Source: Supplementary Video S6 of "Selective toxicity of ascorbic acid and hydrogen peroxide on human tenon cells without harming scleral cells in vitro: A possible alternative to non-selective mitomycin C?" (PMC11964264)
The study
The authors grow primary Tenon fibroblasts (TF) and scleral fibroblasts (SF) from tissue of glaucoma surgery (trabeculectomy) patients, and use live-cell imaging to measure how test compounds affect the survival of each cell type.

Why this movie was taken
It is part of the hydrogen peroxide experiments, done with and without recombinant catalase, an enzyme that breaks down hydrogen peroxide. TF and SF were seeded in one well with a two-chamber insert, which was removed before treatment. Left panel: 500 µM hydrogen peroxide; right panel: the same plus 500 U catalase (methods: 500 U/ml). The printed labels say "mM", but caption and text say µM. In each panel TF are on the left and SF on the right. Hoechst 33342 labels all nuclei (DAPI channel); propidium iodide (PI, red) labels dead cells. Software outlines: yellow, PI-negative nuclei; red, PI-positive. 4X objective; methods give 20 min between images; printed clock 0:00 to 24:00 (h). Scale bar 1000 µm.

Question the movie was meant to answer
Does PI labelling change over 24 h in each cell type, when, and does it differ between the two panels?

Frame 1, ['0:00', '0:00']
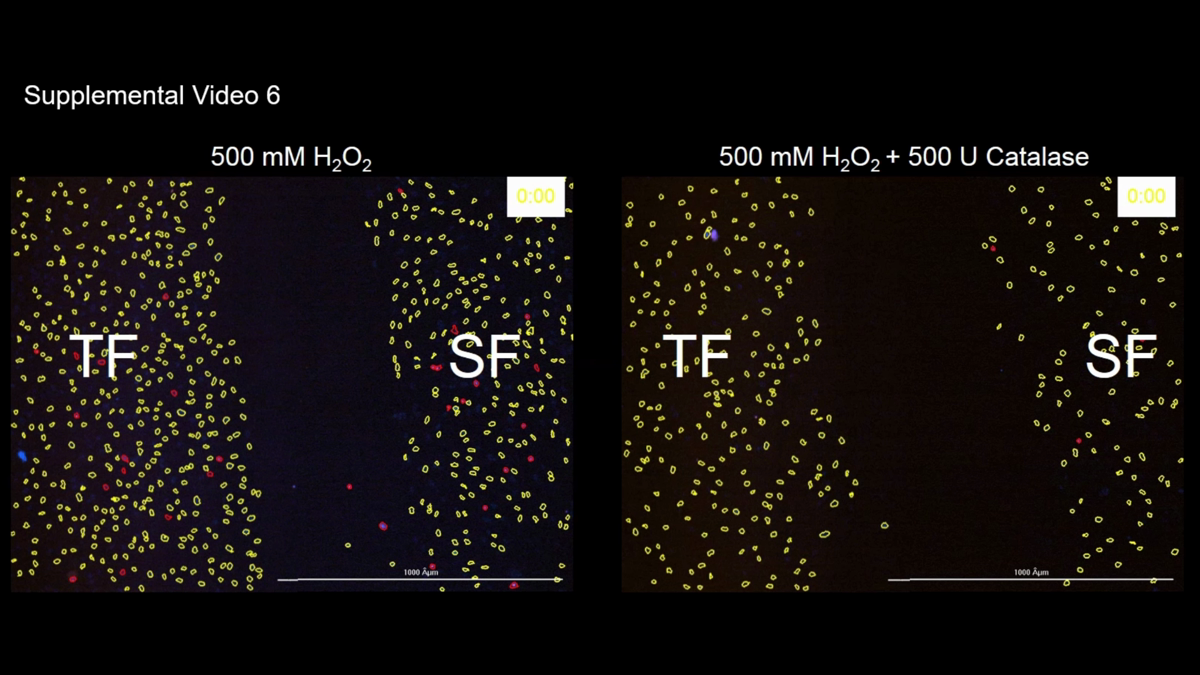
Two human fibroblast populations share each well: Tenon fibroblasts (TF), from the connective tissue over the sclera and a source of scarring after trabeculectomy, and scleral fibroblasts (SF), from the eye's collagen-rich wall. The insert has left a nearly cell-free gap between them, so both sit in the same medium and meet the same dose. Hydrogen peroxide enters cells readily and, with intracellular iron, can form hydroxyl radicals that damage DNA, lipids and proteins. Fibroblasts normally clear it with their own catalase, peroxiredoxins and glutathione peroxidases; 500 µM may outrun that capacity. The added catalase probably works mainly in the medium, splitting peroxide into water and oxygen before it reaches the cells. PI reports the late outcome, because it reaches DNA only once the plasma membrane fails; a PI-negative cell may already be injured.

At 0:00 most cells of both types still exclude PI in both panels. The peroxide-only well already holds scattered PI-positive nuclei among TF and SF, whereas the catalase well shows only a couple, on the SF side. These are probably cells damaged during plating or insert removal, though very early peroxide injury cannot be excluded. The catalase well also has sparser SF, so later deaths should be judged as fractions against each population's own baseline.

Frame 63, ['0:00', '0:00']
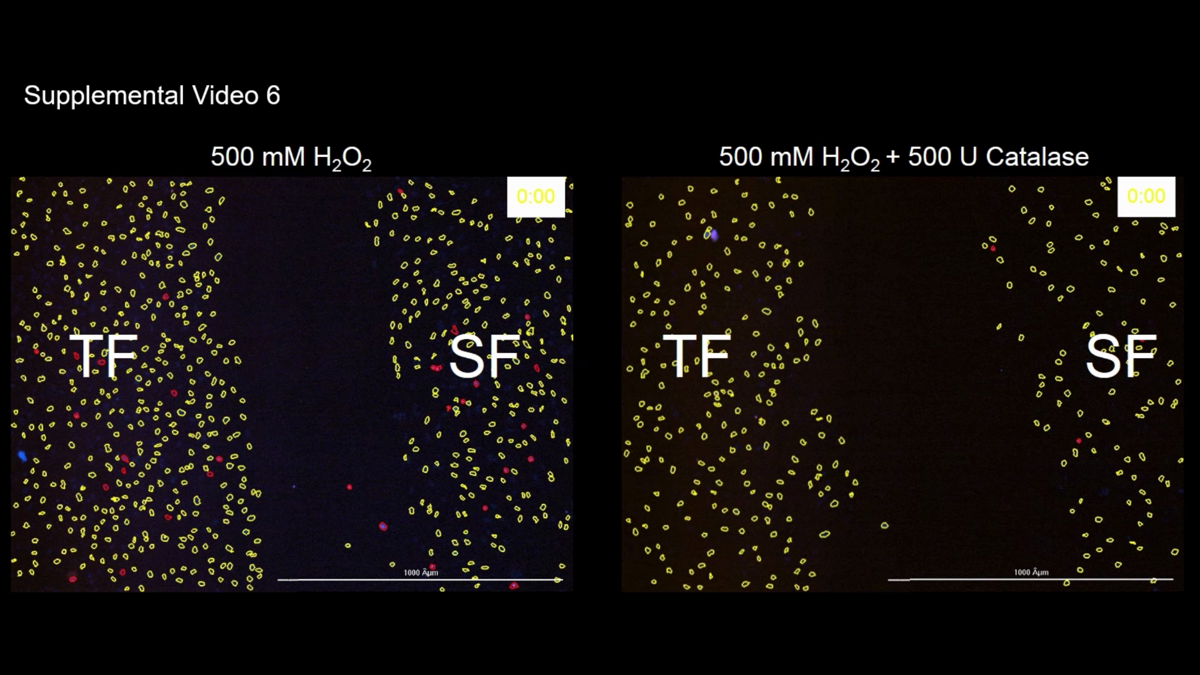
Neither fibroblast population has changed, because no experimental time has passed: both clocks still read 0:00, and the same TF and SF nuclei are PI-positive or PI-negative in each well as before. This is the opening time point held on screen, so the unchanged PI labelling says nothing yet about whether the cells resist peroxide or whether catalase protects them. It remains the baseline, with most membranes intact in both cell types and more PI-positive nuclei already present in the peroxide-only well. Any injury under way inside PI-negative cells would not show with this dye.

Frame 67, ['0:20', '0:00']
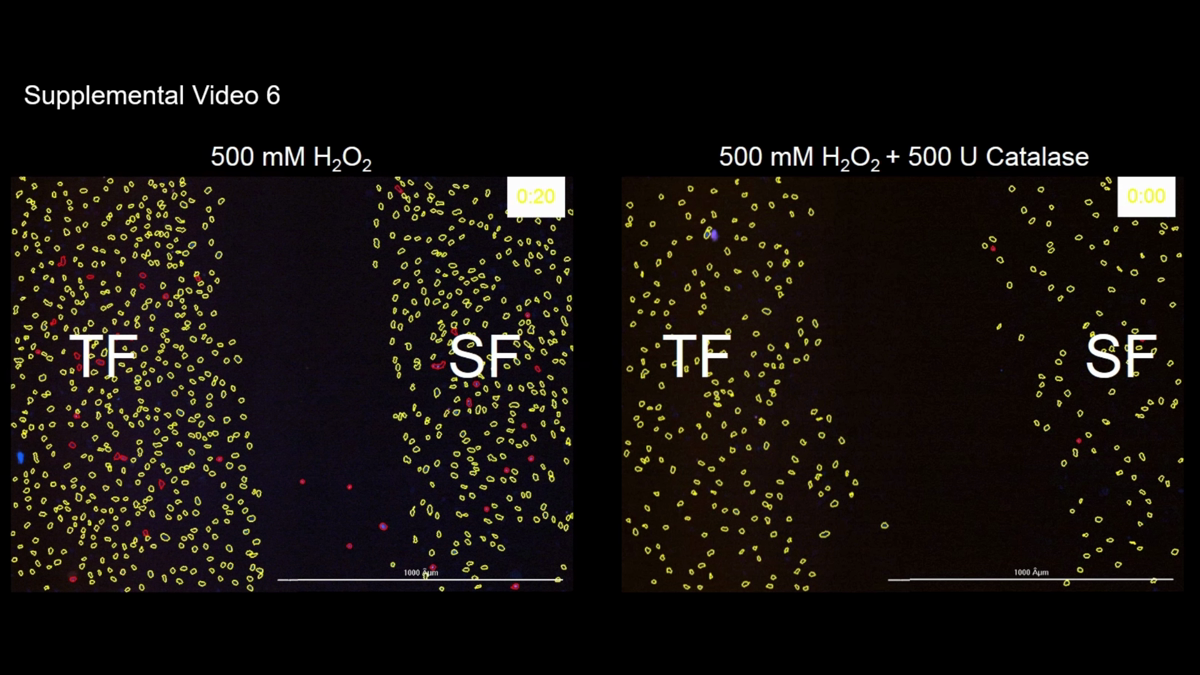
Only the peroxide-only well has moved on, to 0:20, and most TF and SF there still keep their membranes tight against PI. Many more PI-negative nuclei are now outlined in both populations. Fibroblasts cannot have multiplied this fast, so Hoechst is probably still entering cells and bringing dim nuclei above the detection threshold. The 0:00 counts were therefore too low, and the sparse SF I noted in the catalase well may partly reflect incomplete labelling.

SF keep nearly the same PI-positive nuclei, as expected of cells whose membranes have already failed. TF behave differently: about fourteen new PI-positive calls appear, but about half of those made at 0:00 are gone. Membranes that have failed do not usually reseal, so many of these TF calls are probably faint nuclei near the detection threshold rather than deaths, and the positive share of TF hardly changes (about 5%). In the gap, one nucleus outlined as PI-negative at 0:00 is now filled with PI, suggesting that this cell's membrane has failed. The catalase well remains at 0:00, so its unchanged cells say nothing yet about protection.

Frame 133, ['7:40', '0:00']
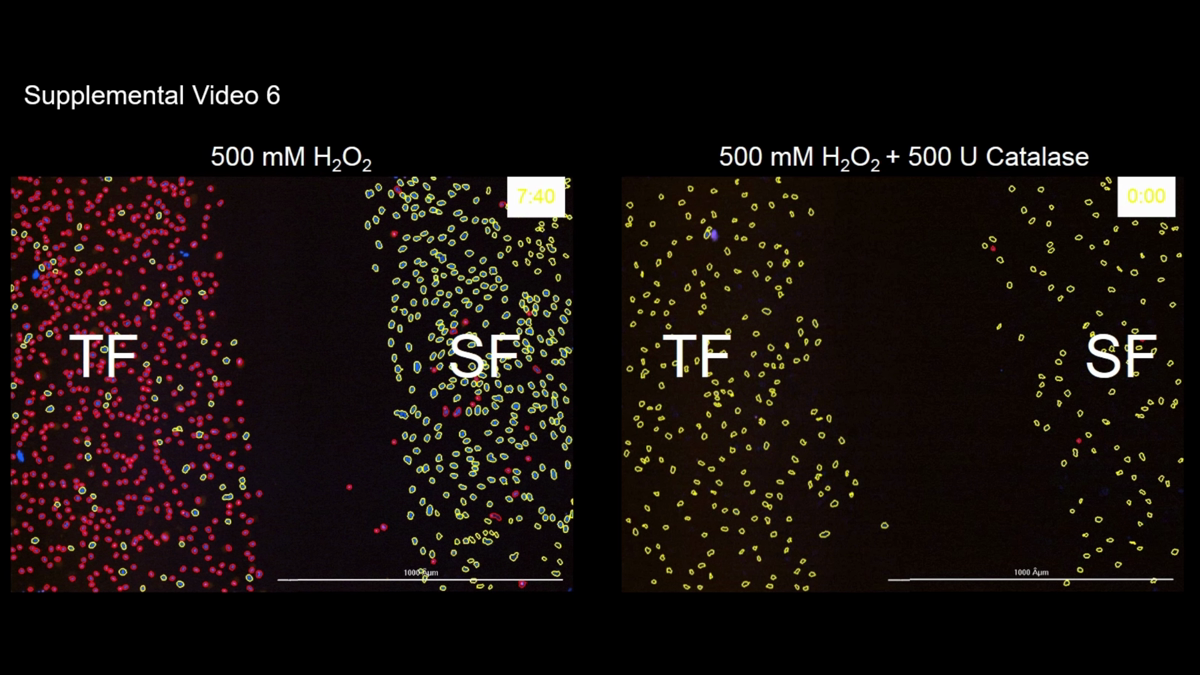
In the peroxide-only well, the Tenon fibroblasts have lost membrane integrity almost as a whole population, while most scleral fibroblasts in the same medium still exclude PI. PI-positive TF stay near 5 to 7% through 3:00, reach about a quarter at 4:00, half close to 5:00, three quarters by 6:20 and roughly 90% by 7:40; SF are still near 7%.

This lag argues against immediate membrane rupture by peroxide. Both cell types are already almost still before TF death begins: between 1:00 and 3:00 a typical nucleus shifts only 2 to 3 µm, so movement probably fails before membranes do. Early damage may lead to delayed failure through energy collapse after DNA damage, lipid peroxidation, or apoptosis ending in membrane leakage; PI cannot separate these. In retinal pigment epithelial cells, 0.5 mM peroxide lowers ATP through PARP-1 and causes PI-positive necrosis without caspase-3 activation (PMC5386356). Deaths are interspersed among PI-negative neighbours rather than sweeping in from the gap, so individual TF probably differ in tolerance. SF may clear peroxide faster or hold less reactive iron, but neither is measured here.

The early plateau suggests that the lasting PI-positive nuclei seen at the start mostly came from plating. The catalase well is still held at 0:00, so protection remains untested.

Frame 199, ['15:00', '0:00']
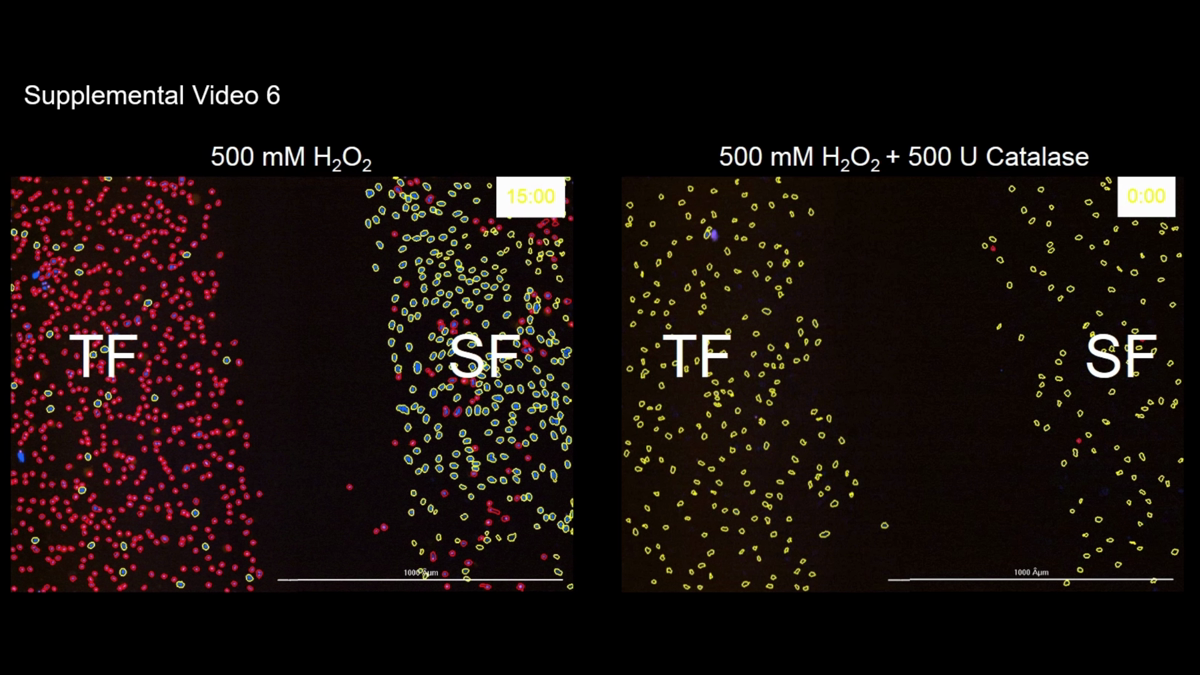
The Tenon fibroblasts have nearly finished dying in the peroxide-only well, while the scleral fibroblasts lose cells slowly. The last TF membranes fail one by one, mostly by about 10:20, and only a few percent of TF remain PI-negative at 15:00. SF rise from about 7% PI-positive at 7:40 to about 23% at 15:00, yet most still exclude the dye, so the difference is not simply a short delay.

New SF deaths are patchy. One crowded group of small nuclei far from the gap has no PI-positive member at 7:40, a few by 10:20 and about 30% by 15:00. Its nuclei were already somewhat smaller than those of other SF before these deaths, so they are more probably a pre-existing subgroup or a crowding effect than cells condensing just before membrane failure. SF bordering the gap are not spared: a few become PI-positive from about 9:20. They die no more often than SF deeper in the population, however, which argues against toxic material spreading from dying TF.

PI-negative SF hardly move, with a typical nucleus shifting about 1 µm in two hours, and none visibly invade the gap, although healthy fibroblasts usually would over these hours. Survivors may therefore be sublethally injured, with motility impaired by ATP loss or cytoskeletal oxidation. The catalase well, still held at 0:00, offers no comparison yet.

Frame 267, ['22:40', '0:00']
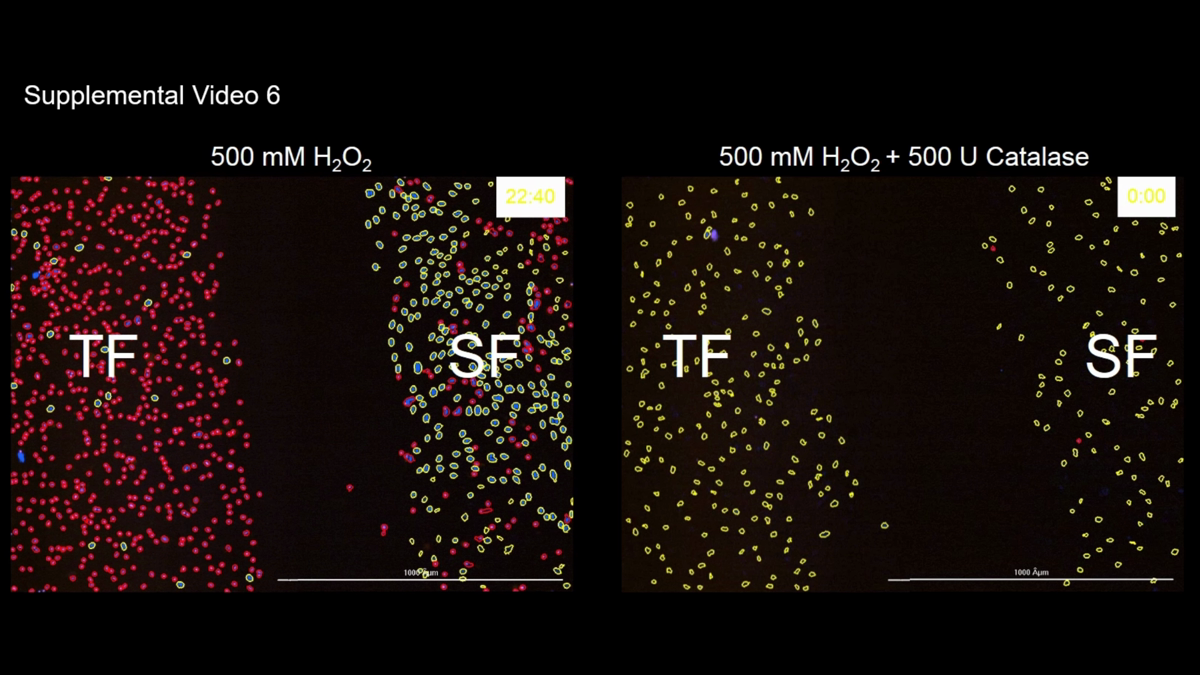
The scleral fibroblasts mostly keep their membranes intact to 22:40, with about 29% now PI-positive, while death of the Tenon fibroblasts has reached a plateau, with only a handful still excluding PI. In many cultures, cells consume a single peroxide dose within hours, and pyruvate, a common medium ingredient, can remove much of a dose within about half an hour (PMC6925109). The late SF deaths are therefore probably delayed consequences of early damage, such as unrepaired DNA or failing mitochondria, rather than continuing attack, though neither peroxide nor medium composition is reported by the movie.

SF losses remain slow and scattered. The patch of small nuclei far from the gap gains more PI-positive members and now has over 40%, the heaviest local loss. The gap border keeps losing single cells too, one by 20:00 and another by 22:40, bringing it to roughly the same share as the interior. SF farthest from the gap are hit hardest, so deaths still do not form a front facing the dead TF.

Surviving SF still stay in place and leave the gap open, so intact membranes do not establish full recovery. The catalase well remains at 0:00, leaving protection untested.

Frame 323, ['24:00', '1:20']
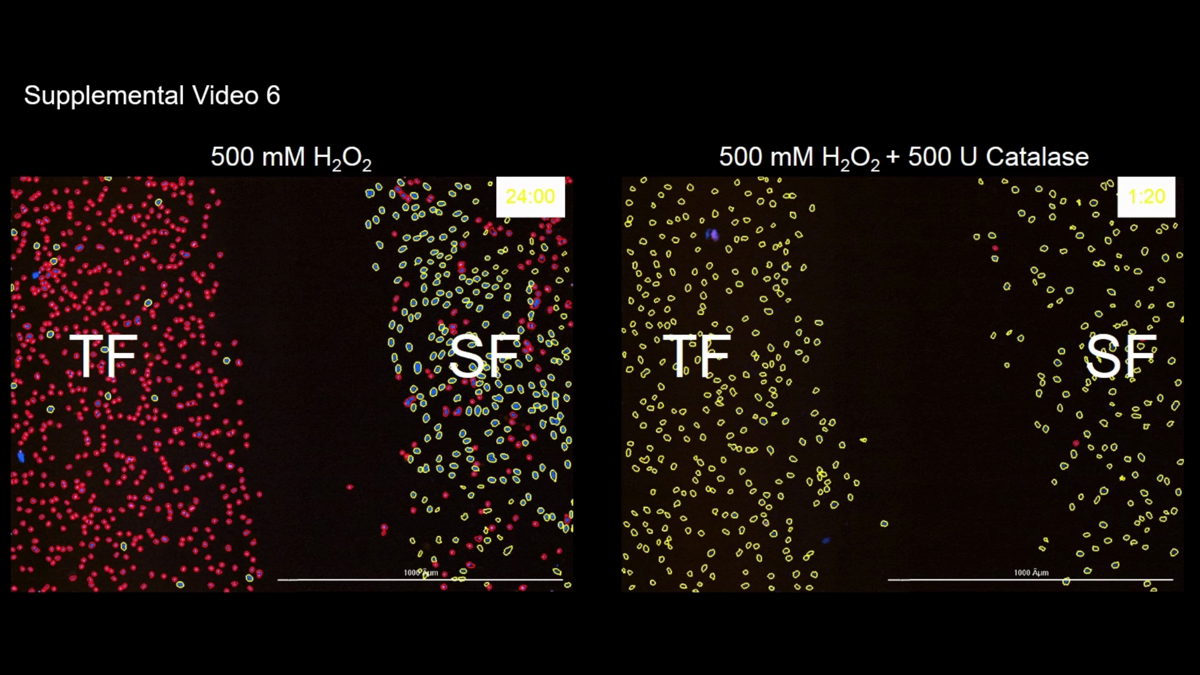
The peroxide-only well ends at 24:00 with its split outcome intact: almost all Tenon fibroblasts have lost membrane integrity, while most scleral fibroblasts still exclude PI. Little changes after 22:40. SF have not visibly closed the gap, so they have survived 24 h by this measure without showing recovered migration.

The catalase well now starts, and by 1:20 many more PI-negative TF and SF nuclei have been detected. As in the other well, this is probably Hoechst loading rather than division, so part of the early SF sparseness was indeed incomplete labelling. TF show no clear PI-positive nuclei, and SF keep only the couple present at 0:00.

That fits catalase removing peroxide, but is not yet proof: TF in the peroxide-only well also looked mostly intact at this age, with mass death evident only from about 4:00. The lower PI background here could reflect gentler plating or prevention of very early injury.

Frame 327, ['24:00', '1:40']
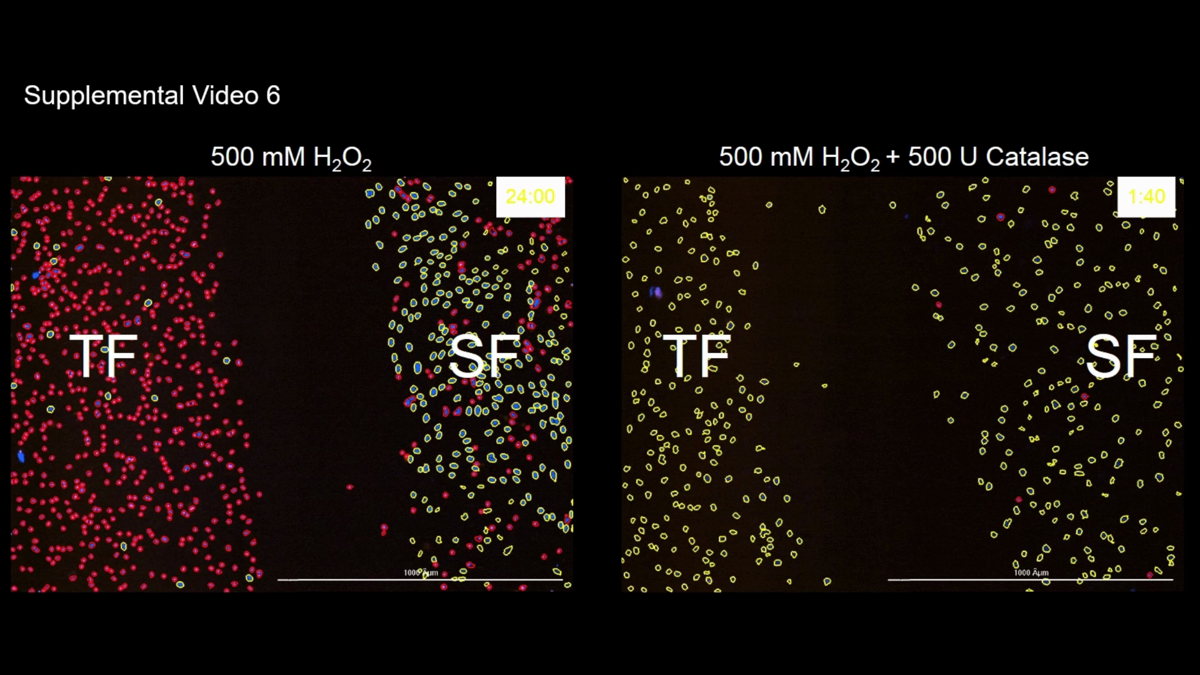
In the catalase well, Tenon and scleral fibroblasts still keep their membranes intact at 1:40, and neither population has migrated as the frame might suggest. TF, SF and their PI-positive landmarks all shift together by the same amount, so the imaged field moved rather than the cells. The apparent TF retreat and SF advance are therefore not biological, and the gap between the attached populations is essentially unchanged.

TF still show no clear PI-positive nuclei. The few extra PI-positive SF are mostly in areas previously out of view or hidden by the label, so they do not demonstrate new deaths, but later counts need this shifted field as their baseline. Two small PI-negative nuclei now lie in the gap where none matched before; these are probably loosely attached cells carried by medium, since crawling fibroblasts would rarely travel so far in 20 minutes.

Protection remains unproven, because TF without catalase were also largely PI-negative at this age.

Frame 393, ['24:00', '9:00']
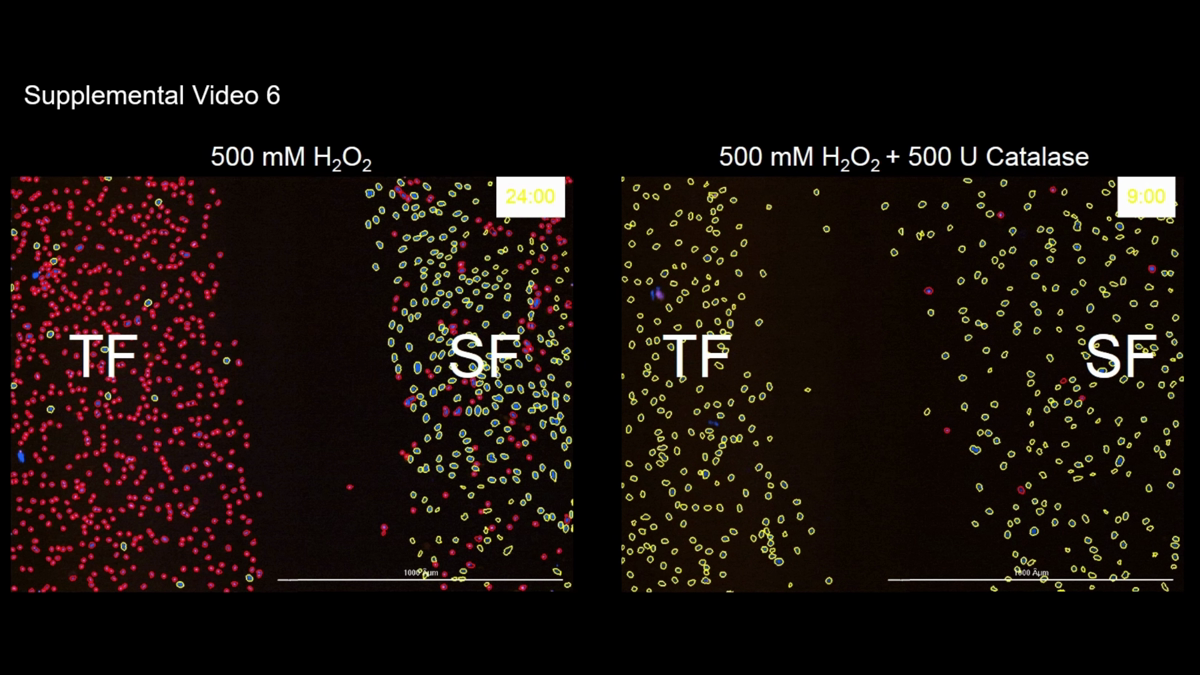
The Tenon fibroblasts keep their membranes intact through the period that killed this population without catalase: at 9:00 none is clearly PI-positive, whereas the peroxide-only TF were mostly dead by 6:20. That is now strong evidence for protection. If fully active, 500 U/ml of catalase should clear 500 µM peroxide within seconds to a minute, probably before most cells commit to the delayed death seen in the other well. TF survival under the same dyes and illumination also argues against these as the main cause of that death.

Scleral fibroblasts lose only isolated cells. One bordering the gap turns from PI-negative to PI-positive between 1:40 and 3:00, and a few interior nuclei follow by 6:40, with no wave developing. These may be plating injury or background turnover.

Both cell types also keep moving. A typical nucleus shifts about 6 µm (TF) and 8 µm (SF) between 2:00 and 4:00, against about 2 µm for either type in the peroxide-only well at that age, before most TF there had died. Peroxide therefore probably stops movement early, and catalase prevents this too. The two small cells in the gap persist and crawl past each other, one covering over 100 µm; they are living, attached cells even if they first arrived loose. At single time points, including 9:00, one of them is missed by the outlining. The gap between the populations barely changes, so directed migration remains modest.

